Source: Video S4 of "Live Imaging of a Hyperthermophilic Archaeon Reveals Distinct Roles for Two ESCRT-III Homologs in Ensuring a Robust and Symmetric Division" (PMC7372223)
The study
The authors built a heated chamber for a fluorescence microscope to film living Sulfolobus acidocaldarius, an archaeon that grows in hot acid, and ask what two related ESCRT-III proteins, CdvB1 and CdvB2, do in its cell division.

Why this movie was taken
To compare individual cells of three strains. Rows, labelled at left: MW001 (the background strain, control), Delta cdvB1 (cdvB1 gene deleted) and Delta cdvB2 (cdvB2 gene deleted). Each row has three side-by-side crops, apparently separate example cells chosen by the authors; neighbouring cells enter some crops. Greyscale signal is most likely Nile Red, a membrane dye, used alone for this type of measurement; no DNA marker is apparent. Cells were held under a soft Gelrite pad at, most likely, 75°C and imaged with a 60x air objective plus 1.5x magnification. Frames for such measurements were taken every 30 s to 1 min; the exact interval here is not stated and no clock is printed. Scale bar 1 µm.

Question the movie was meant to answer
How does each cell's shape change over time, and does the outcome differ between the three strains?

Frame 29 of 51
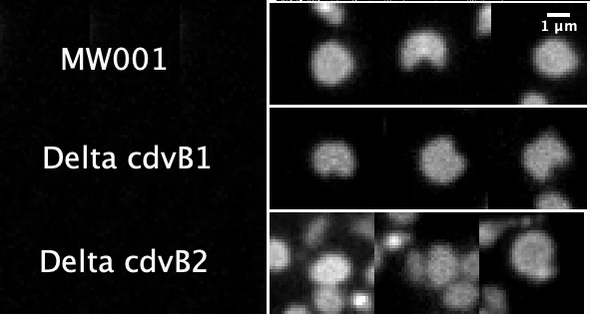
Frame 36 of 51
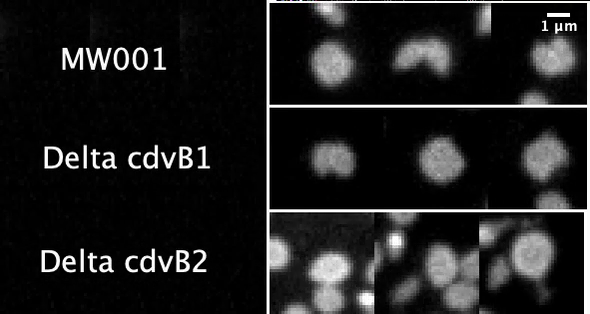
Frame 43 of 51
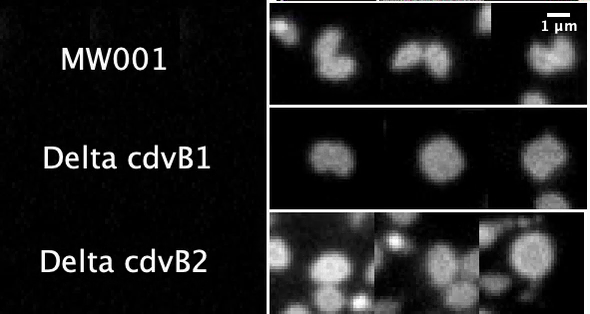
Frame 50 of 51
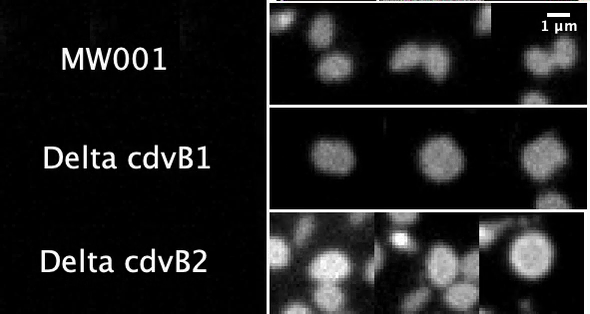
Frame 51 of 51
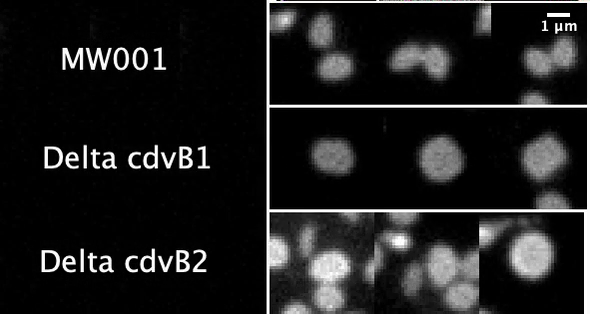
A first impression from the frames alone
Established furrows reopen gradually and the cells remain single. Seen: the middle cell's notch shrinks over about 28-38 and the body is round afterwards. The first cell's notch persists from about 23 to 43, then is gone by about 45-46, leaving an oblong. Established: the envelope includes a protein S-layer, so reopening means both membrane and coat relax outward. Inference: polymer probably disassembles or loses grip before scission, and pressure restores the outline. Whether these cells later retry, or become polyploid, is unknown. Rotation of a one-sided notch out of view remains possible.

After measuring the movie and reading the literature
Archaeal cells start dividing, then round up again
In this heat-loving archaeon, three of three chosen cells lacking the division protein CdvB1 began pinching in two, stopped, and smoothed out again as single cells, which is the failed division the authors made the movie to show.

The observation is real, but it is the result the movie was made to show.

What cannot be tested comes first. These three cells have no z-stack, DNA label or ring label, so tilt of a one-sided notch, DNA content and the state of the division ring are out of reach. I looked for a furrow turned toward the viewer as an interior brightness change; the test lacked a positive control and settles nothing.

In 3 of 3 featured Delta cdvB1 cells a notch forms and is lost without separation. Its smoothed depth peaks at 4.3, 3.8 and 6.3 pixels and ends at 1.0, 0.9 and 1.1, close to the starting 0.7-0.8; three intensity thresholds agree. In 0 of 3 featured MW001 cells does the furrow reopen: final depths are 16.7, 10.7 and 7.9 pixels. At the strictest threshold one MW001 cell reads as round, but only because its separated bodies are then counted apart. The authors picked all these cells, so the counts are not rates.

The first account needs adjusting. Two cells begin reopening at about frames 26-28, the first only at about 38-43. That cell loses its notch but stays oblong. It seemed to reopen faster than the others, but its duration changes from 3 to 9 frames with threshold, so I do not lean on it.

Fading of 10-15% occurs in two cells, yet dimming the notched frames and adding noise keeps the notch. Each clear notch keeps a steady direction as it shallows, which argues against rotation in the image plane but not against tilt. The paper's DNA-labelled cell retains two DNA masses side by side after its furrow closes, making regression much the likeliest reading.

Failed division before scission is therefore well supported. The proposed mechanism, ring polymer coming apart or losing grip while pressure rounds the cell and the coat relaxes, is untested here. The authors suggest instead that CdvB1 may aid force generation.

The source paper states the finding: cytokinesis halts and nascent daughters fuse back into one cell in 16% of Delta cdvB1 divisions and 1-2% in other strains. Figure 3D-E shows and plots it, and Figure S2 adds excess DNA and more failures at 65 C. Video S3 marks two further failures that I could not resolve. A later paper reports division bridges collapsing without the S-layer under osmotic stress (PMC12207459), and another finds one-sided furrows in normal cells (PMC8383144). Nothing in the main observation remains new.

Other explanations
1. Rotation of a one-sided notch out of view, about 4%. For: one plane, one-sided notches. Against: direction steady in three cells, which excludes rotation within the image plane but not tilt; DNA-labelled example in the paper.
2. Focus, bleaching or threshold, about 2%. For: 10-15% fading in two cells. Against: three thresholds agree and the dimming-plus-noise control keeps the notch; the one large frame jump (frames 8-9) precedes reopening. Defocus was not simulated.
3. Complete separation followed by cell fusion, under 1%: no separated daughters seen in 3 of 3; notches about 0.2-0.3 um deep in cells about 1.8 um wide. The paper's 'fuse back together' refers to nascent daughters.
4. Pad pressure or dye as a contributor: not tested here. The supplement shows bad immobilisation gives blebs (Figure S1D), not seen in these cells; MW001 fails rarely in the paper's immobilised assay.
5. How regression happens (ring disassembly, detachment, weak force): undecided, no ring label.

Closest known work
PMC7372223 (source, opened): the nearest; same strain, same movie, same event, with rates and DNA. Nothing in the main observation is left as new.
PMC12207459 (opened, passages): without S-layer protein SlaA, in 4% sucrose, 44% of divisions fail, with bridges collapsing just before abscission. Same: failure after constriction. Differs: cause, stage.
PMC8383144 (opened, passages): 20% of normal furrows begin on one side; one-sided notches are ordinary. All 86 divisions gave two daughters.
PMC10017037 (opened, keyword passages only): ring composition and Vps4-driven disassembly; no regression passage found with my words.
PMC11796394 (not opened; abstract opening only): sequential ESCRT-III roles in S. islandicus.

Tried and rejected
First script failed on a missing module. Rotation in the image plane: not supported. Fading: tested by dimming and noise, rejected. Interior furrow line as a test of tilt: uninformative, no positive control. Abrupt reopening of the first cell: weakened because its duration changes with threshold. Video S3 arrowed cells: not resolved, not counted. Area increase on reopening: not used, depends on threshold and fading.

